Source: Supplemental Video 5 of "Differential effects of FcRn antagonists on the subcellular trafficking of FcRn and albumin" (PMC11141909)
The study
FcRn is a receptor that binds IgG and albumin taken up by cells and salvages them from breakdown in lysosomes. Drugs that block FcRn are used to lower IgG in autoimmune disease. The authors compare several FcRn antagonists (two full-length antibodies and an engineered Fc fragment) in cultured cells and mice, asking how each one affects the receptor and albumin handling.

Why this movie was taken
It is one of five matching live-cell movies, each with a different treatment or control. Here, human HEK293 cells stably expressing human FcRn fused to GFP, with β2-microglobulin, are treated with N027, a full-length human IgG1 antibody against FcRn (an analog of nipocalimab), at 500 nM according to the figure legend. It was added immediately before imaging (time 0). Green is FcRn-GFP, the only channel. Single panel; each frame is a maximum intensity projection of a spinning-disk confocal stack (0.57 µm steps, 40x objective), every 20 min for 16 h. The clock is printed in minutes. No scale bar is visible.

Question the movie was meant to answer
What happens, if anything, to the amount and distribution of FcRn-GFP signal in the cells over 16 h with N027?

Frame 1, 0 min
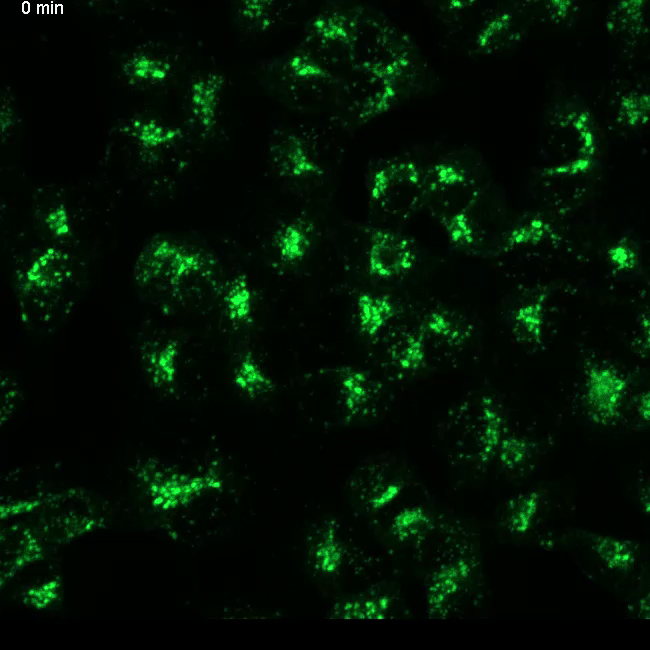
These HEK293 cells keep most of their FcRn-GFP inside, on endosomes, where the receptor does its work. FcRn, a heavy chain paired with β2-microglobulin, is known to bind IgG and albumin at separate sites at acidic endosomal pH. It then carries them away from the lysosomal route and releases them at the near-neutral cell surface, and the receptor itself survives many such rounds.

At time 0 the receptor sits in bright vesicles crowded beside the nucleus or curving around it, leaving the nucleus dark, with smaller puncta scattered toward the periphery. The crowded pool is probably sorting and recycling endosomes gathered near the microtubule-organizing centre, perhaps with some late endosomes or Golgi; without a second marker these cannot be told apart. Little signal outlines the plasma membrane, consistent with a mainly intracellular receptor. Expression varies between cells.

N027 has only just been added, so this is effectively the baseline. Nipocalimab-type antibodies bind FcRn through their Fab arms at both neutral and acidic pH, so N027 could stay attached throughout the cycle, and its two arms could crosslink receptors. The test is whether occupied FcRn keeps recycling, is held in a different compartment, or is sent to lysosomes and lost, which would dim the GFP.

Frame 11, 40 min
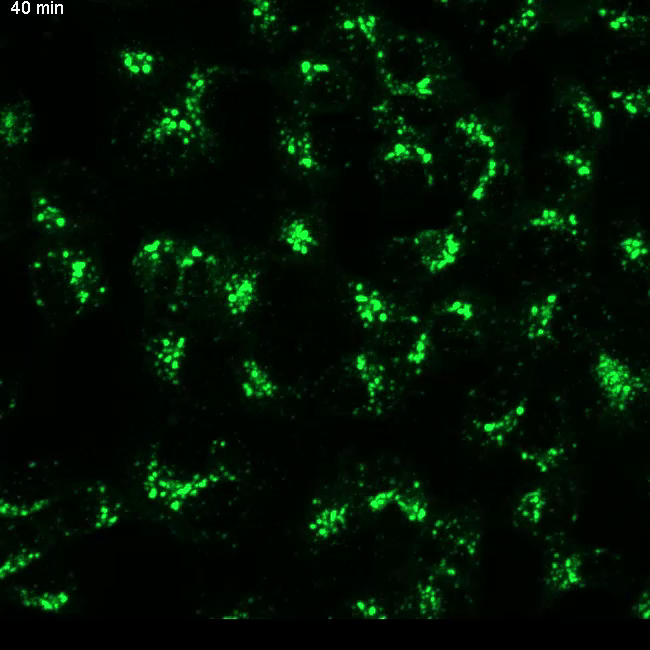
Within 40 minutes of N027 addition, the cells gather FcRn into fewer, larger and brighter endosomes. At the start many cells held a hazy crowd of small vesicles beside the nucleus; by 20 minutes these are resolving into distinct bodies, and by 40 minutes most cells carry a handful of swollen or tightly clustered ones, with less faint signal between them. The brightest bodies' share of the signal rises from about 32% to 37%, while total signal stays level. The pace fits endosome traffic, since uptake and endosome fusion take minutes.

Probably the antibody enters with FcRn cycling through the surface, or by fluid uptake, and stays bound. Crosslinked receptor may then enter recycling tubules poorly and build up in sorting or late endosomes that fuse or cluster. Medium change or warming is an unlikely cause: in the matching medium-only and wild-type Fc movies, the bright share instead falls by about half over the same 40 minutes.

The receptor is redistributed rather than plainly lost: vesicles remain bright, and no plasma-membrane outline appears. Whether these endosomes are heading for lysosomes cannot be told yet. The response is uneven, with at least one strongly expressing cell still packed with small puncta.

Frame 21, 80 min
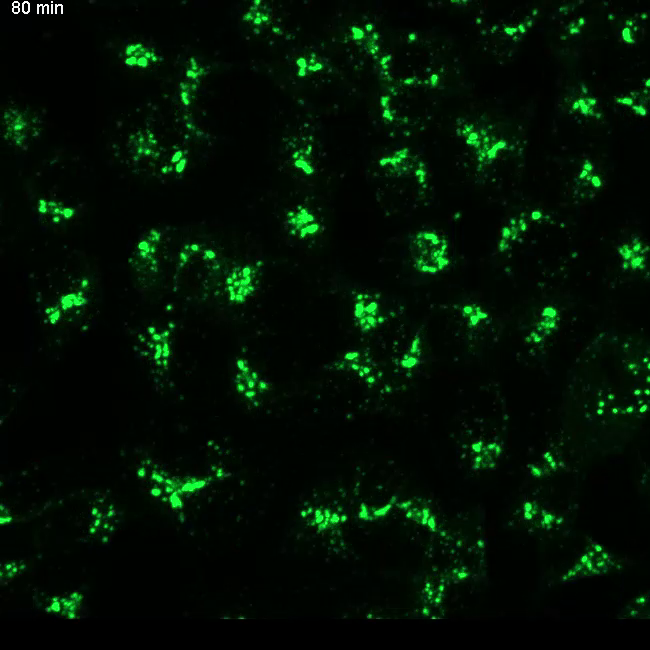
The cells go on concentrating FcRn into large endosomes beside the nucleus, but more slowly than in the first 40 minutes. In many cells, neighbouring bright bodies now sit as tight clumps or short bars; docking, fusion and simple overlap in the projection cannot be separated here. The strongly expressing cell that lagged, packed with small puncta at 40 minutes, has coarse clumps by 60. By 80 its place holds a broad, evenly hazy cell with only separate round vesicles around a darker middle. It is probably the same cell entering mitosis, with its endosome cluster dispersed, although spreading would look similar.

Another cell draws in from an elongated shape to a compact ring of endosomes. It may be rounding for mitosis or losing its grip on the dish, so this need not be a drug effect.

Bright endosomes persist in nearly every cell and no surface outline appears, so there is no clear receptor loss yet. Antibody-bound FcRn is probably being held in endosomes, though lysosomal delivery could still follow: GFP facing the cytosol would dim only after it is taken inward and degraded.

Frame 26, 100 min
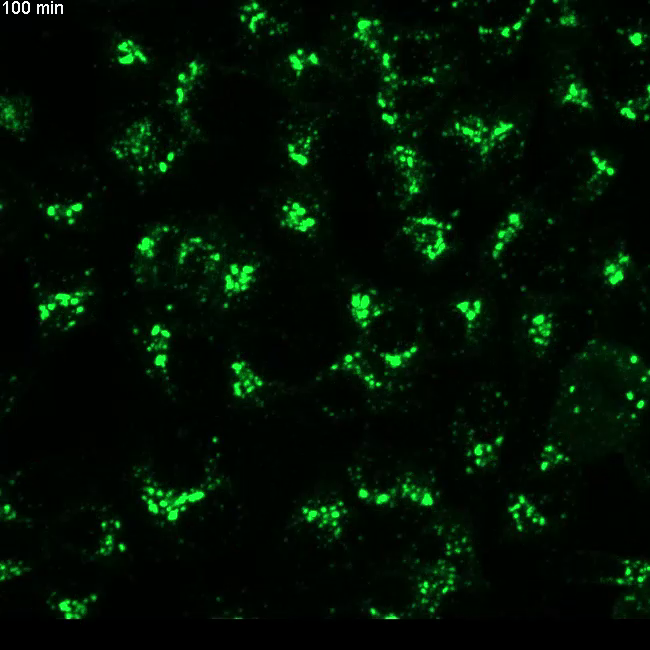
The cells are holding FcRn in the enlarged endosomes they formed during the first hour, and the redistribution is now close to a plateau. Nearly every cell keeps a bright juxtanuclear cluster with no clear overall dimming, and no plasma-membrane outline appears. Within clusters the bodies keep rearranging: some bars break into separate round endosomes while other groups tighten, so part of the earlier clumping was probably reversible docking or overlap rather than fusion.

The compact, ring-like cell has loosened again, its endosomes spread around a darker centre. No daughter cells appear, so the mitosis suggested earlier now looks less likely than a brief change of shape.

Cells still differ: a few carry many small puncta, while the broad, hazy cell shows fewer, well-separated vesicles. Its haze could be receptor in the ER or in unresolved small vesicles. Persistent bright endosomes fit retention of antibody-bound FcRn, but new synthesis could mask slow degradation.

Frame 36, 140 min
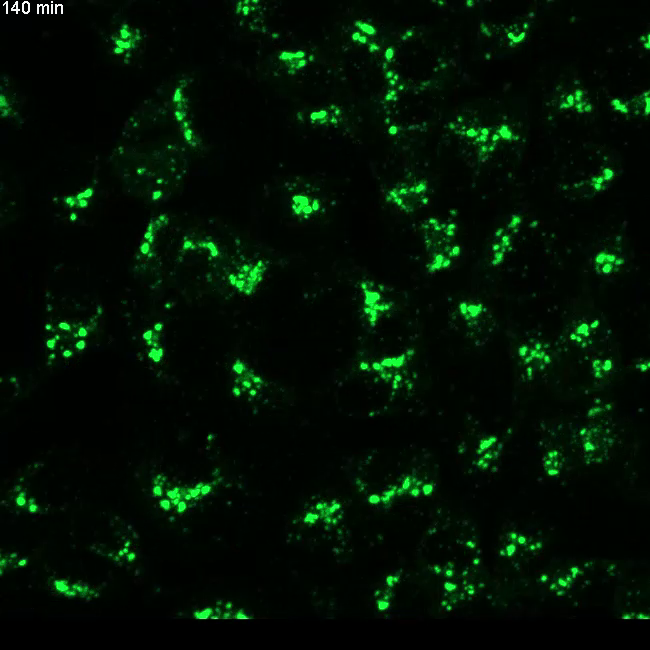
Cell division now appears to be reshaping the FcRn compartment in a few cells, while most simply hold their enlarged juxtanuclear endosomes. By 120 minutes, the broad, hazy cell with scattered vesicles has given way to separate endosome groups, and by 140 these are compact and bright, as expected if it had rounded in mitosis and divided. In other human cells, the recycling-endosome protein FIP3 goes from diffuse in metaphase to membranes at the centrosomes in early anaphase (PMC3310825), so a similar dispersal and regathering is plausible here. Without a DNA marker, I can't assign each group to a daughter. Another cell has now lost its dense puncta and become broad and hazy with sparse vesicles, so it may be entering division.

One late-responding cell, earlier full of small puncta, now carries fewer, larger endosomes, as if catching up with the others. Overall FcRn signal is not clearly reduced and no surface outline appears, so retention still fits. The regathered vesicles show that the receptor compartment persists through apparent division in N027.

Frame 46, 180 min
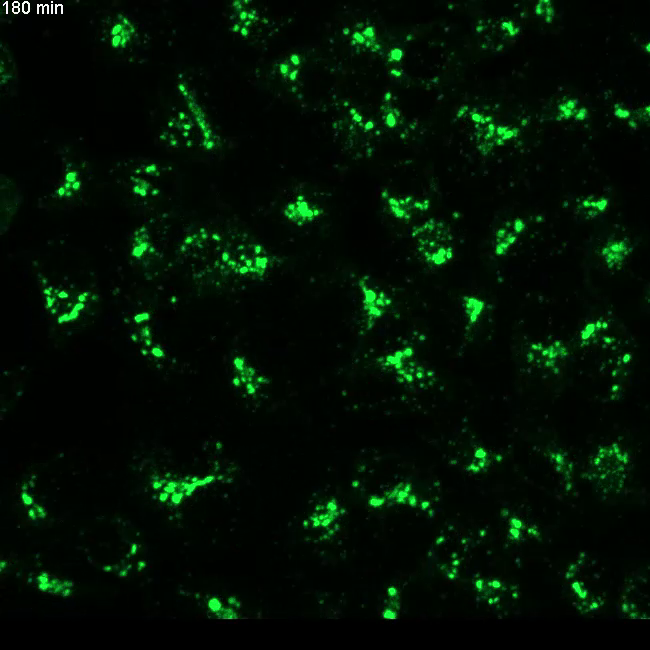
Cell division is again dispersing and regathering the FcRn endosomes, while receptor retention elsewhere is largely unchanged. The cell that had turned broad and hazy stays that way through 160 minutes. By 180 its place holds two separate vesicle groups, which fits the division suggested earlier, with each probably marking one daughter. The adjacent line of endosomes stays intact throughout, so it probably belongs to a neighbour.

The regathered vesicles are bright again within about 20 minutes. That is probably too fast for new synthesis alone, so the haze was more likely receptor spread through small or out-of-focus-thin endosomes than receptor lost. At the edge of the field, another cell now looks broad and hazy and may be in the same state.

Below the dividing cell, an arc of endosomes loosens into scattered puncta, showing that clustering remains reversible. Most other cells keep bright juxtanuclear endosomes without a surface outline. Three hours into N027, there is still no clear net loss of FcRn, although replacement could hide slow degradation.

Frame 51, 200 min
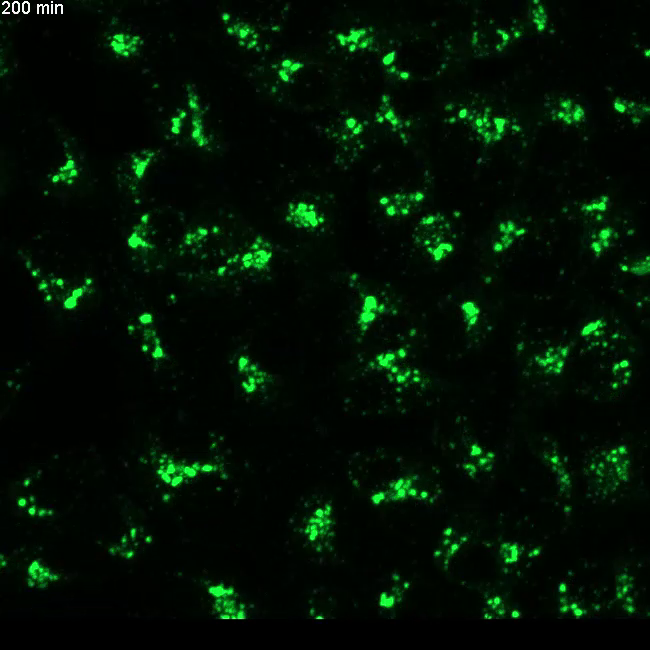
The two presumed daughter cells are finishing the rebuilding of their endosome compartments. The scattered puncta in each group have drawn together into a compact, bright cluster, which strengthens the case for division and probably reflects dynein-driven transport back toward each centrosome. The neighbouring line of endosomes shortens and breaks into separate bodies, so it was a row of vesicles rather than one long tubule, perhaps stretched along the rounded cell while it divided.

Just below, the loosened arc regathers into two groups; whether these belong to one cell or two is unclear. The long bar in a cell lower in the field likewise resolves into distinct oval endosomes, again pointing to reversible docking or alignment rather than fusion.

Elsewhere, N027-treated cells keep bright, enlarged juxtanuclear endosomes, one still packed with small puncta. No surface outline or general dimming appears. Past three hours, the receptor pool still looks retained in mobile endosomes, though slow turnover matched by synthesis remains possible.

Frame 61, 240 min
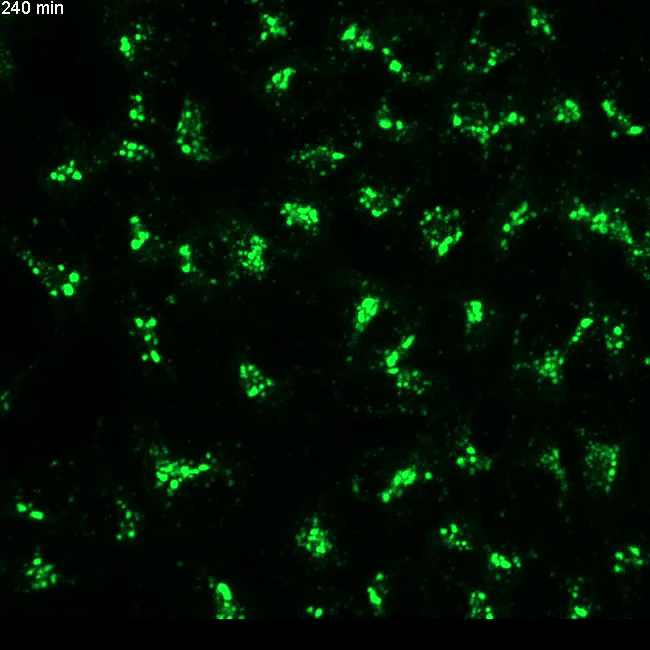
Four hours into N027, the cells still hold FcRn in bright, enlarged endosomes beside the nucleus. These keep moving and regrouping, with no obvious net change in receptor signal. Near the edge of the field, two neighbouring endosome groups draw together by 220 minutes. By 240 they line up with vesicles from the previously hazy edge cell, forming a band that probably spans more than one cell. That cell's haze has become grainy puncta, which suggests its receptor was redistributed rather than lost.

Elsewhere, endosomes form a file between two clusters, and another cell's separate vesicles align into a short bar. Such files probably reflect movement along microtubules or crowding against the nucleus. One small group moves steadily away from a neighbouring elongated cluster, most likely because two cells are separating.

Lasting enlargement with continued movement argues against a general transport block, but does not show that FcRn still recycles to the surface. No surface outline appears, and slow degradation balanced by synthesis remains possible.

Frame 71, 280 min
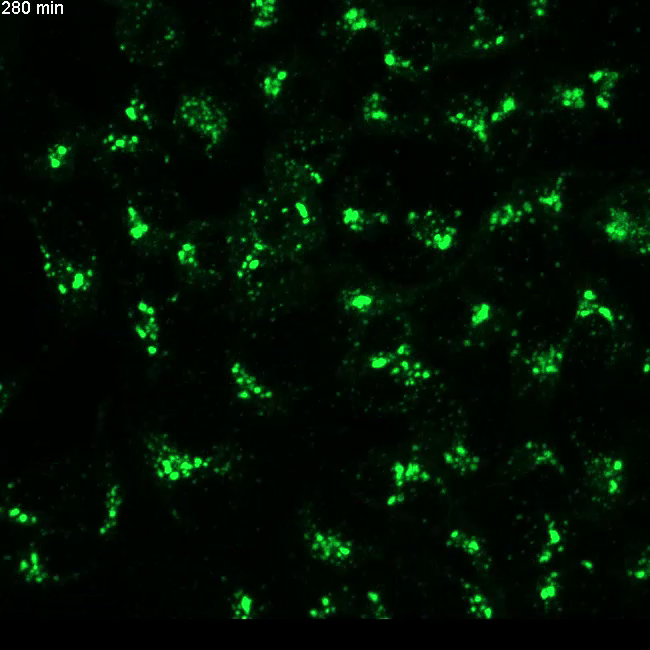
Several cells are dispersing their FcRn endosomes again while most of the population keeps its bright juxtanuclear pool. In the upper left, a cell with compact bright vesicles at 240 minutes has only sparse puncta by 260, and by 280 is broad, rounded and faintly hazy. This matches the earlier apparent mitoses, so it is probably entering division. Near the centre, neighbouring clusters draw close by 260 minutes and then loosen into scattered vesicles over a hazy area. That could be further divisions or cell spreading, and regathering would favour division.

The band near the right edge splits: one group moves off to join the line of a neighbouring cell's endosomes, while the rest tightens into a grainy cluster. This supports the earlier view that it spanned several cells.

A few clusters look smaller or looser, and signal summed over the field, about 96% of its starting value at 240 minutes, is now about 89%. Dispersal may account for some of this, and untreated cells show a comparable dip at this time, so it is not yet a sign of N027-driven loss. No surface outline appears.

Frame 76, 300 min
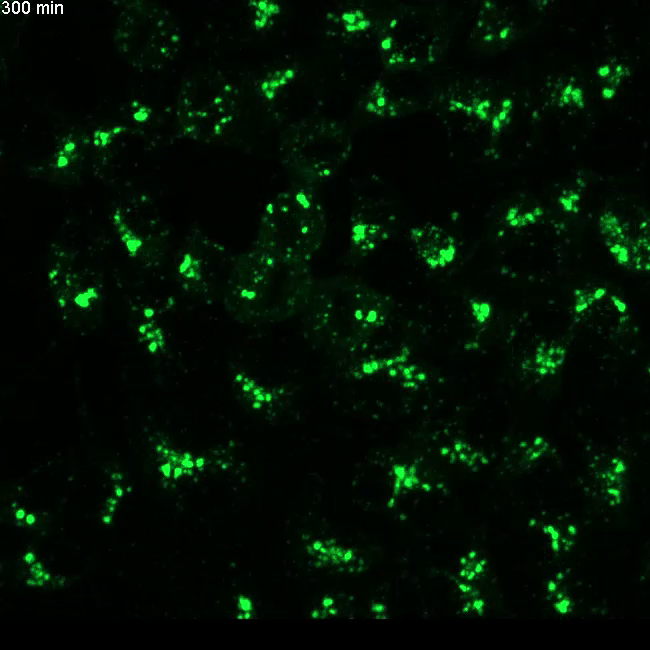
Near the centre, a group of neighbouring cells pulls in and rounds up, probably for mitosis, opening sharp dark gaps where faint cell signal lay at 280 min. Three or four now show as rounded bodies with a dim, even FcRn-GFP haze. In the uppermost the haze is broken by a dark horizontal slit, and in a lower one by a slanted dark band; each is probably a metaphase plate seen edge-on, where packed chromosomes exclude the receptor, rather than a round nucleus. Several still carry one or two bright, large endosomes, so dispersal is incomplete. Pulling between neighbours may add to the gaps, since not every cell has a slit. The haze is probably receptor in small vesicles or ER made easier to see as the cells thicken; no plasma-membrane line is resolved.

The upper-left rounded cell remains dispersed, so its suspected division is unconfirmed. A cell below it, until now packed with small puncta, spreads them into fewer, separate vesicles and may be starting the same change.

Away from these cells, bright juxtanuclear endosomes persist. Five hours into N027, field-wide signal is about 88% of its start, but cells in medium alone dip at least as far by now.

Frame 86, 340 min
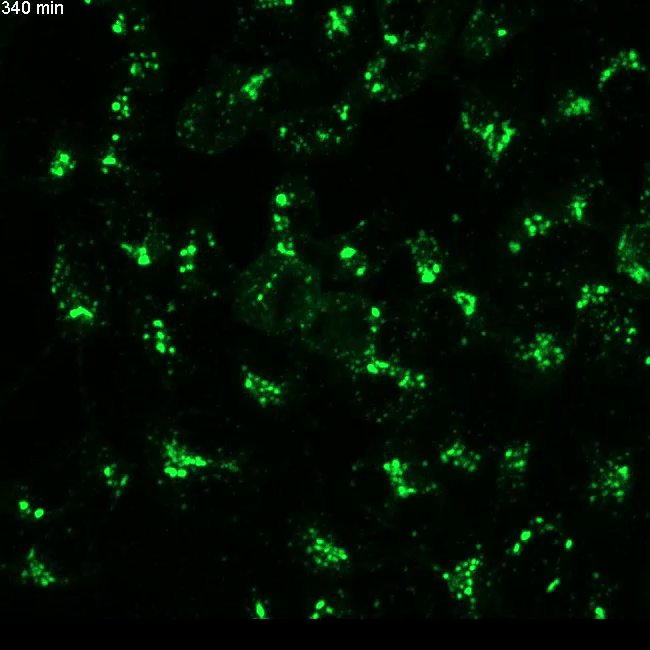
Several of the rounded cells now divide or move toward it, and their FcRn endosomes begin to regather. The upper-left cell stays dispersed through 320 min, but by 340 separate bright vesicle groups occupy its place, fitting two daughters. Near the centre, the uppermost hazy cell, which had a dark slit, likewise gives way to a band of brighter puncta. The hazy body below it has parted by 320 into two bright groups, consistent with another division.

Two rounded cells farther down remain hazy, with fewer bright endosomes inside. One keeps the slanted dark slit it had at 300 min, so it is probably still in metaphase after about 40 minutes. The upper-left cell once packed with small puncta is now a broad, hazy oval and probably following the same course.

In the lower right, a short bar of endosomes opens into a widely spaced arc, again showing reversible alignment. Elsewhere N027-treated cells keep bright juxtanuclear FcRn, with no resolved surface outline. Field-wide signal is down to about 84% of its start, matching medium alone, so receptor loss caused by N027 is not shown. Continued apparent division suggests the cells remain healthy enough to cycle.

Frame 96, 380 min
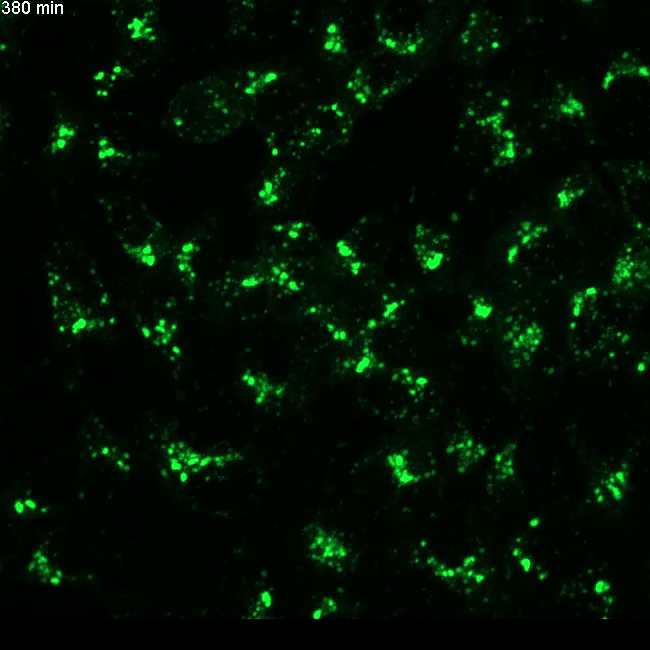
The two hazy, rounded cells near the centre now rebuild their FcRn endosome pools, as expected after division. By 360 min separate bright vesicle groups replace the haze, two of them on either side of where the slanted slit lay, and by 380 the groups lie farther apart, some as tighter clusters. That geometry supports the slit being a metaphase plate, although groups from neighbours lie too close to assign each to a daughter. Just above, a column of endosomes splits into two groups, probably belonging to separating cells.

The upper-left oval cell remains hazy with sparse puncta, so its receptor is still dispersed and its suspected division unconfirmed. The bright group beside it keeps its own shape and probably belongs to a neighbour.

Elsewhere clusters keep changing shape: one in the lower right opens into a broad arc, while a nearby compact ring closes into a solid clump. Bright endosomes return after dispersal, and field-wide signal recovers slightly, to about 88% of its start. With no surface outline, FcRn is still largely retained inside beyond six hours, with at most a modest net loss.

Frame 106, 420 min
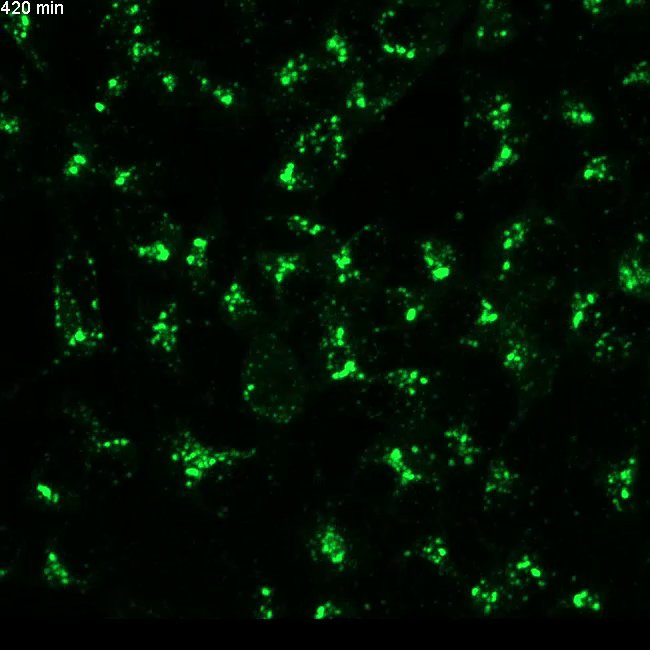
The upper-left oval cell, hazy at 380 min, now appears to have divided. By 400 min small bright endosome groups replace its haze, and by 420 these have drawn into two separate clusters, as expected if each daughter gathers its inherited vesicles toward its centrosome. The bright group beside it persists and moves away, supporting its assignment to a neighbour.

A cell left of centre does the reverse: its bright cluster is still compact but hazier at 400 min, and by 420 a smooth, faintly hazy oval with sparse puncta takes its place, so it is probably entering mitosis. Above it, two adjoining groups move apart, probably as neighbouring or daughter cells separate. In the lower right, the broad arc breaks into separate clusters.

At the left, one cell's puncta line a dark oval, probably its nucleus; these are discrete endosomes, not a continuous surface outline. Seven hours into N027, bright FcRn endosomes persist across the population. Field-wide signal is about 85% of its start, close to medium alone, so turnover is at most slow.

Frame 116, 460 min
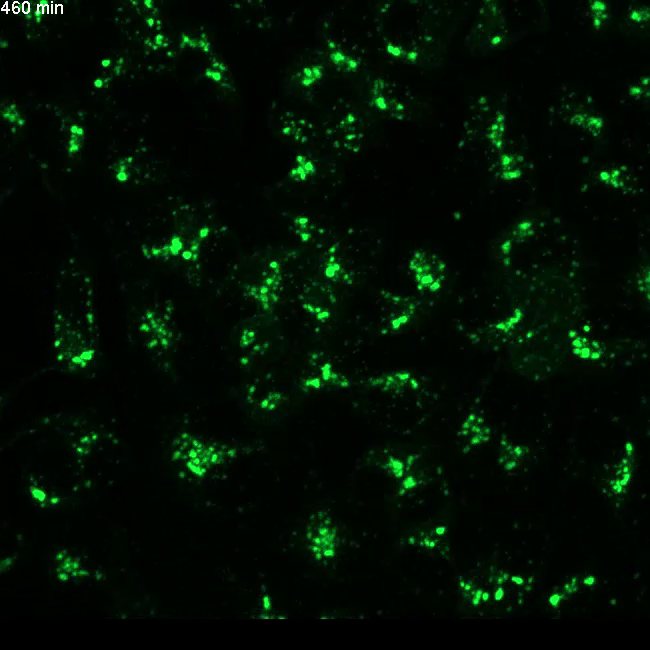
The cell left of centre appears to complete division, carrying its FcRn endosomes through. It is a compact, hazy round body with sparse puncta at 440 min, and by 460 two sets of brighter vesicles occupy opposite ends of its place, presumably one per daughter. This supports the mitosis suspected at 420. Such rapid return again favours regathering of existing receptor over new synthesis.

Right of centre, another cell enters a similar state: its vesicle cluster gives way to a round, hazy body by 440, and by 460 the haze is broader and fainter. It may be elongating in late mitosis, but its endosomes have not regathered, so division is unconfirmed.

Above the centre, an arc of puncta separates into two groups without clear rounding, so simple rearrangement or neighbouring cells moving apart is as likely as division. Elsewhere, clusters at the lower right align again into a loose row. Most cells keep bright endosomes with no surface outline, and field-wide signal is about 83% of its start nearly eight hours into N027, a slow decline rather than a collapse.

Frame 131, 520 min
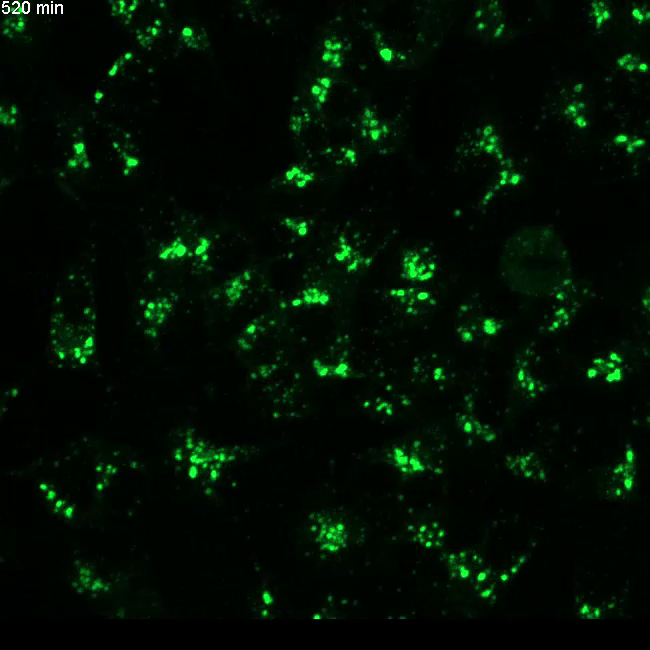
Division continues under N027, and two cells give good evidence that the hazy bodies are mitotic. Right of centre, a cell whose endosomes arced around a dark nucleus at 460 min becomes grainy and hazy by 480 and a smooth, round body by 500, when a dark slit already shows off-centre; at 520 the slit crosses its middle. It is probably a metaphase plate seen edge-on, where chromosomes exclude FcRn-GFP. The cell's bright endosomes have almost vanished, so the receptor is probably spread through small vesicles and perhaps ER. The hazy cell just below has given way to two puncta groups, consistent with its division.

Below the centre, another cell passes from an arc of vesicles to a hazy oval, carries a slanted dark slit at 500 min, and by 520 leaves two sparse groups on either side, probably early daughters whose endosomes are not yet fully clustered. Nearby, a string of endosomes linking two clusters separates again.

Nondividing cells keep bright juxtanuclear pools. The round cell shows no brighter rim, so surface accumulation remains unsupported. Field-wide signal has eased to about 78% of its start, now below cells in medium alone (88%), so a partial net loss of FcRn is emerging.

